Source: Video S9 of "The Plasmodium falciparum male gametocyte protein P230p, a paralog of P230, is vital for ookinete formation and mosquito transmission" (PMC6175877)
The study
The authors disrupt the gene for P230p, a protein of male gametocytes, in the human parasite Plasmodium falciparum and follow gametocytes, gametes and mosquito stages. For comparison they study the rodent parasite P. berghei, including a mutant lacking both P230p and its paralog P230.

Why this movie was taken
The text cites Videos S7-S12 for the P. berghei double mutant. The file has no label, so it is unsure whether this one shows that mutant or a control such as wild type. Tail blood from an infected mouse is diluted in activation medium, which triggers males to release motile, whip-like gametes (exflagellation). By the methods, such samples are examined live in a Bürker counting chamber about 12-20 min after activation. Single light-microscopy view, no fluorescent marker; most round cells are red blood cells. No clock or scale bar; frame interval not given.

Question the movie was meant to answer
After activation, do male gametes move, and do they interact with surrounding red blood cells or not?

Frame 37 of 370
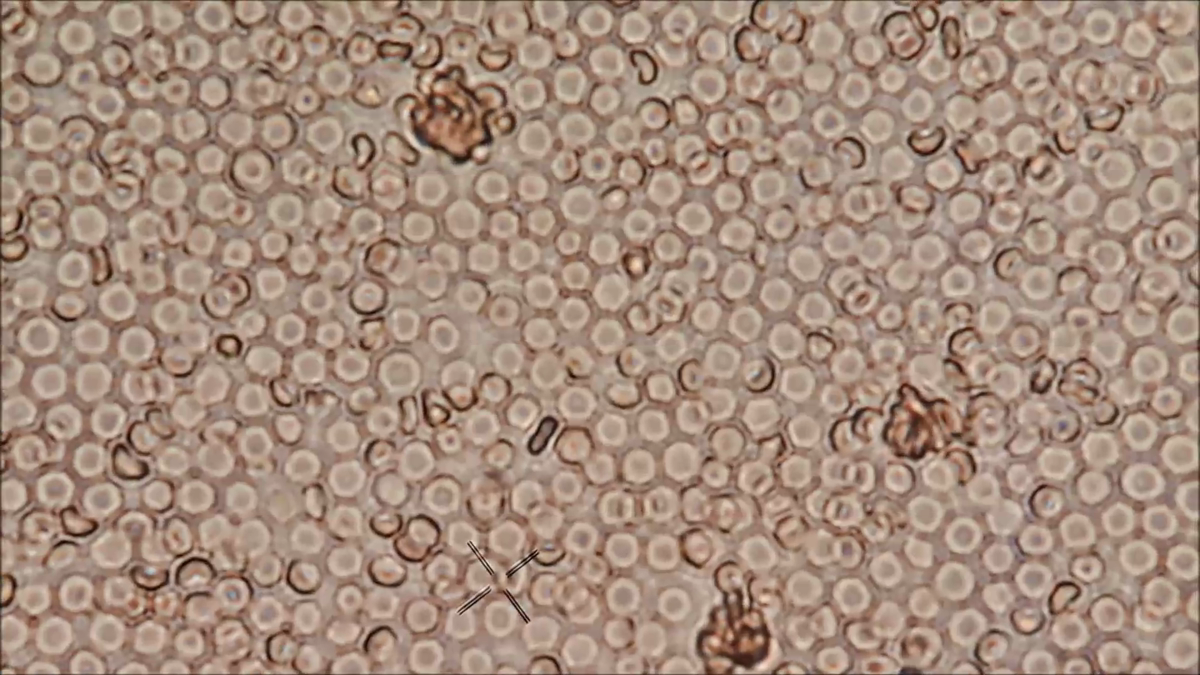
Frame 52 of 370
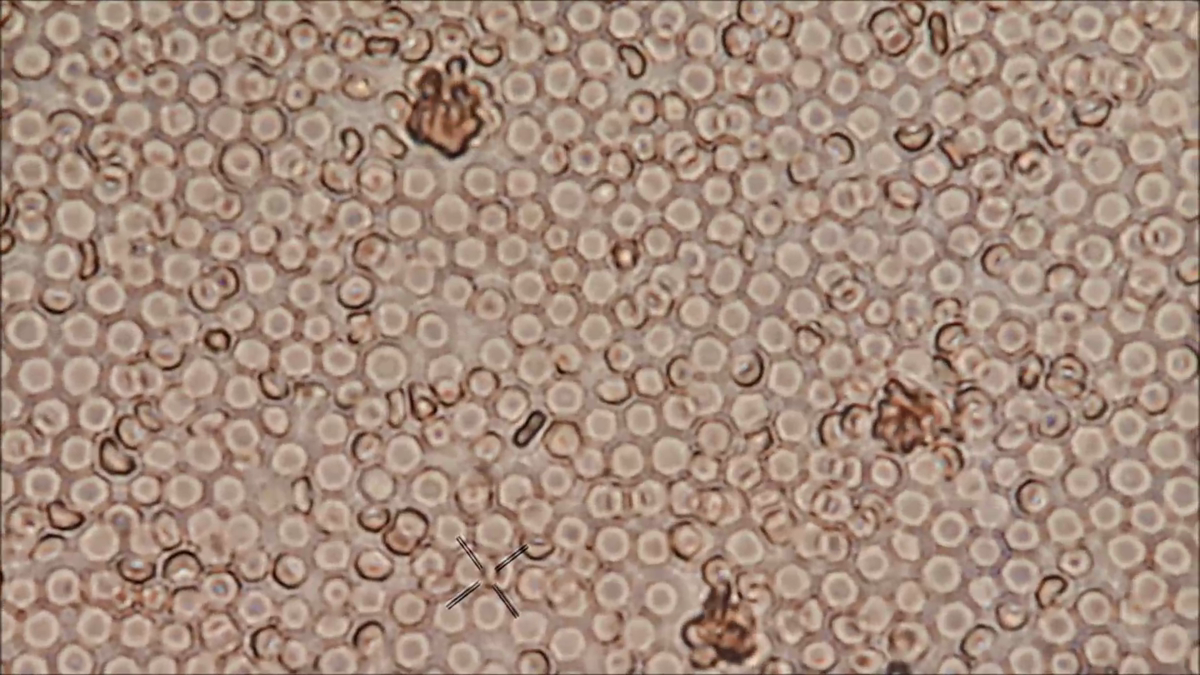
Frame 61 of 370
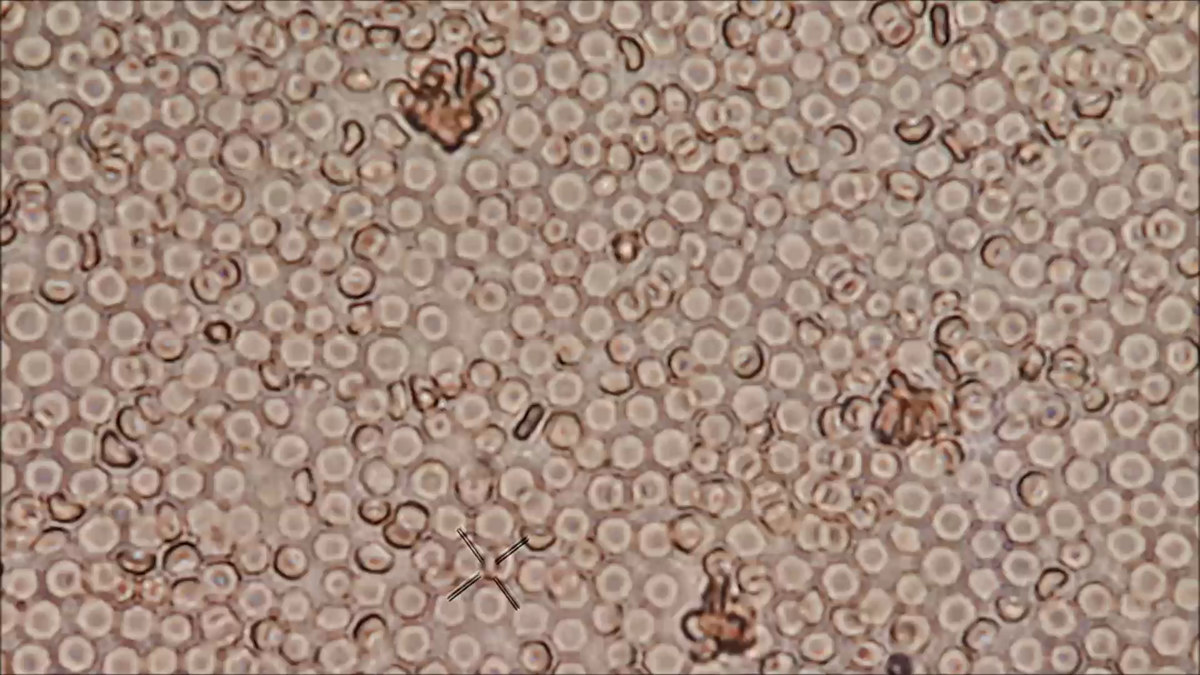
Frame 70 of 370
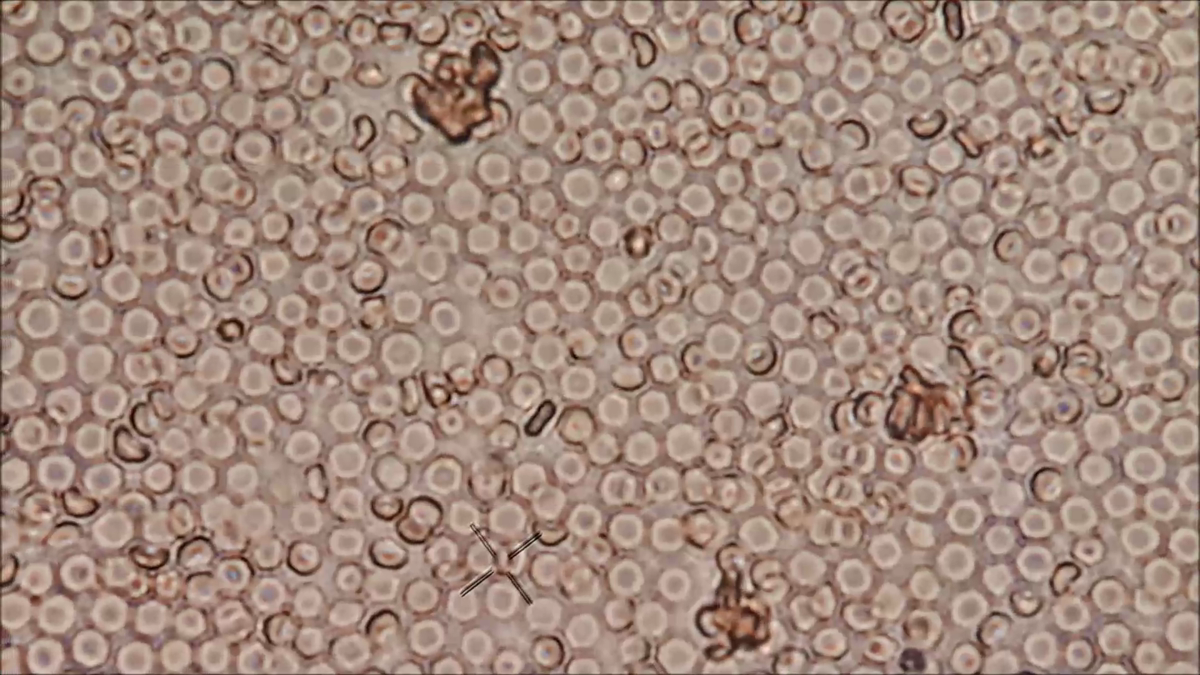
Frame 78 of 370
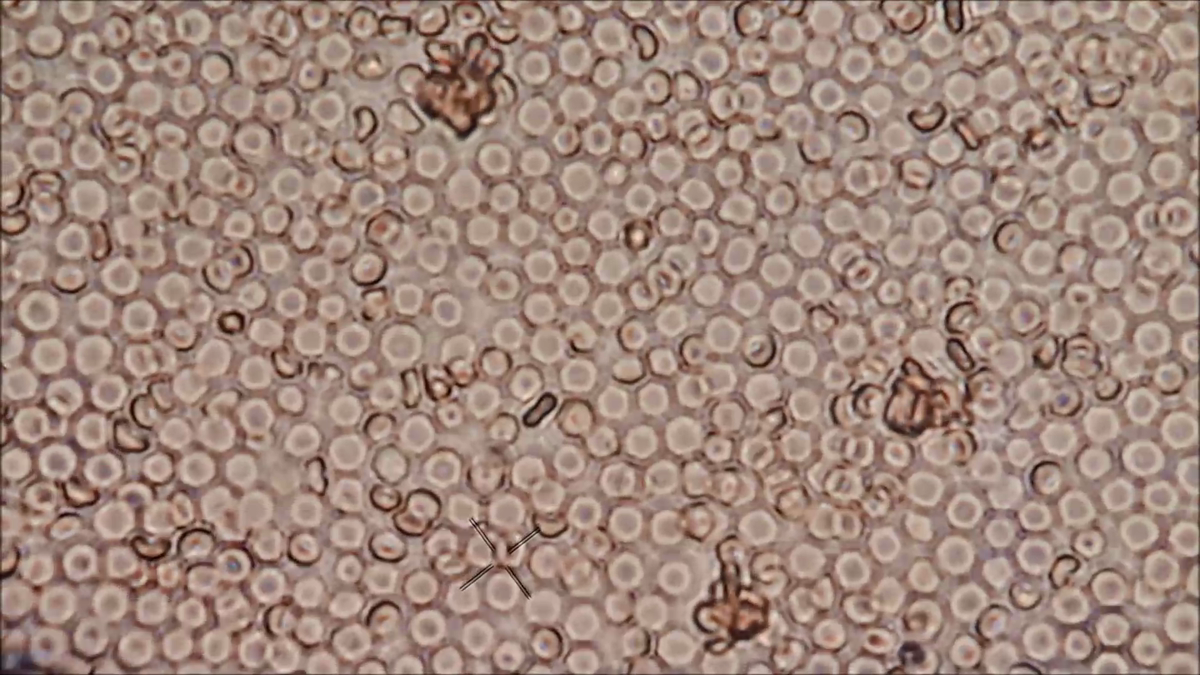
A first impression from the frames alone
One red cell is touched, released, jolted across a gap, then captured and kept. Seen: earlier notes follow the cell being pressed from about 28, free by 108, displaced across a visible gap at 118-132, touching and hooked by 134-148, then wedged as a pale outline from about 156 to the end. Known: male gametes stick to red cells, and P230 is needed for this in P. falciparum. Inference: attachment may be a two-step process, with weak reversible contact followed by lasting binding. If this film is the double mutant, it would be direct evidence of red-cell binding without P230 and P230p. No gamete or bond is resolved.

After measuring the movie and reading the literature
Red cell moved before a gamete cluster hooks it
In one event, a red blood cell at the edge of a writhing malaria gamete cluster lost contact, moved about a third of its own width while visibly separate, and was then hooked and dragged, but it ended up looking wedged beside the cluster rather than shown to be bound to it.

What is missing comes first: this is one cell at one of three clusters in one movie, no gamete was seen, the genotype is unknown, and the sampling of other clusters was too sparse to call the event rare or common.

When malaria males exflagellate, their gametes stick to red cells and bundle them into writhing clusters. The first reader followed one red cell on the left flank of the upper cluster and proposed two-step attachment, weak contact then lasting binding.

Most of the sequence is real. The cell lies beside the cluster in frames 1-27, is overlapped from 28, visible at about 43-58, overlapped again at 61-70 and clear from about 107. At 126-134, slightly later than first reported, its centre shifts 9 px, a third of its diameter, in three frames while 15-23 px of clear space parts it from the cluster; it comes back 14 px and meets the cluster at 134. Camera and bulk flow cannot explain this: 0 of 828 blocks elsewhere moved 5 px or more. It is then bent, dragged and pressed against a curved neighbour by 157; the outline is continuous, so it is the same cell.

The ending is weaker than claimed. The cell stays there to 370, but at 166-172 and about 358-370 a bright line parts it from the receding cluster. Its small movements follow the curved neighbour (0.38, 0.60) more than the cluster (0.09, 0.40), though some coupling to the cluster remains. Wedging fits; a lasting bond is not shown. Nor was there a single weak stage, but repeated contacts. The two-step model is unsupported.

The simplest reading is that an unresolved gamete tugged and tilted the cell before the cluster hooked it. This is inference: the gap showed no filament, and a local fluid push by the moving cluster edge is a serious rival. Free P. berghei gametes, even without P230, are already reported to attach to red cells and deform them (PMC2851734).

Genotype does not rescue the claim. The supplement ties S7-S12 to three lines with no key. Even if S9 were the double mutant, red-cell binding without both proteins is the paper's stated result.

No second full example was seen in 2 other S9 clusters or in 3 clusters of S7 and S8, but a jolt of about eight frames could be missed. What is left is one measured time course of a known kind of gamete-red cell handling, of low general interest.

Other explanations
1. Near-field fluid push or pull by the writhing cluster, no gamete on the cell (0.35). For: the cluster edge recedes and returns in the same frames. Against: blocks around the cluster move 0-2 px, except about 3 px in blocks holding the curved cell or the cell's own rim; tilt is easier with a direct grip. Not excluded: the cell is the nearest loose one.
2. A tether left from earlier contact pulls it back (0.1). For: pointed rim at 108-118. Against: first movement is upward, not toward the cluster, and the point faces down.
3. Two-step binding, weak then lasting, as something this film shows (0.05). For: it does remain in place for over 200 frames and has some x coupling to the cluster (0.40). Against: several earlier contacts, no bond visible, wedged position, and a line of separation when the cluster recedes.
4. Camera drift, bulk flow or identity swap (under 0.03). Against: field control 0 of 828; continuous outline through 103-170.

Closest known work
PMC2851734 (opened, passages), nearest: P. berghei Δp230 males form exflagellation centres like wild type (72-90 % v 76-92 %), and single free Δp230 gametes often attach to red cells and produce characteristic shape deformations. Same: gamete-driven attachment and deformation. Differs, and all that is left as new: a timed record of one cell leaving contact, moving with a visible gap and being hooked again.
PMC6175877 (source, opened): same assay, population score only.
PMC2944832 (opened, passages): P. berghei gamete flagellum; no matching red-cell contact found.
PMC13196769 (abstract only): gametes lacking Pfs230 cannot bind red cells, P. falciparum.
PMC7269671 (abstract only): stochastic bonds between merozoite and red cell; simulation of another stage.

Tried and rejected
First contour tracker was mis-seeded and failed on many frames; re-seeded, still wrong in gap values at 103-106 and 119-120. Contour-tracked control cells also drifted by several px in the packed layer, so template and block matching served as controls. High-gain search for a filament in the gap found only a bright halo; with no visible gamete as positive control, that does not show absence. Motion map: the cell is at the 99.6th percentile at 126-134, but the surroundings of every cluster are bright too. Null window 110-113 gave block motion up to 4.5 px (p99 3.2), larger than in the event windows, so the noise floor varies; none reached 5 px. Literature searches on stepwise or reversible gamete-red cell attachment found nothing closer; older closed papers were not readable.

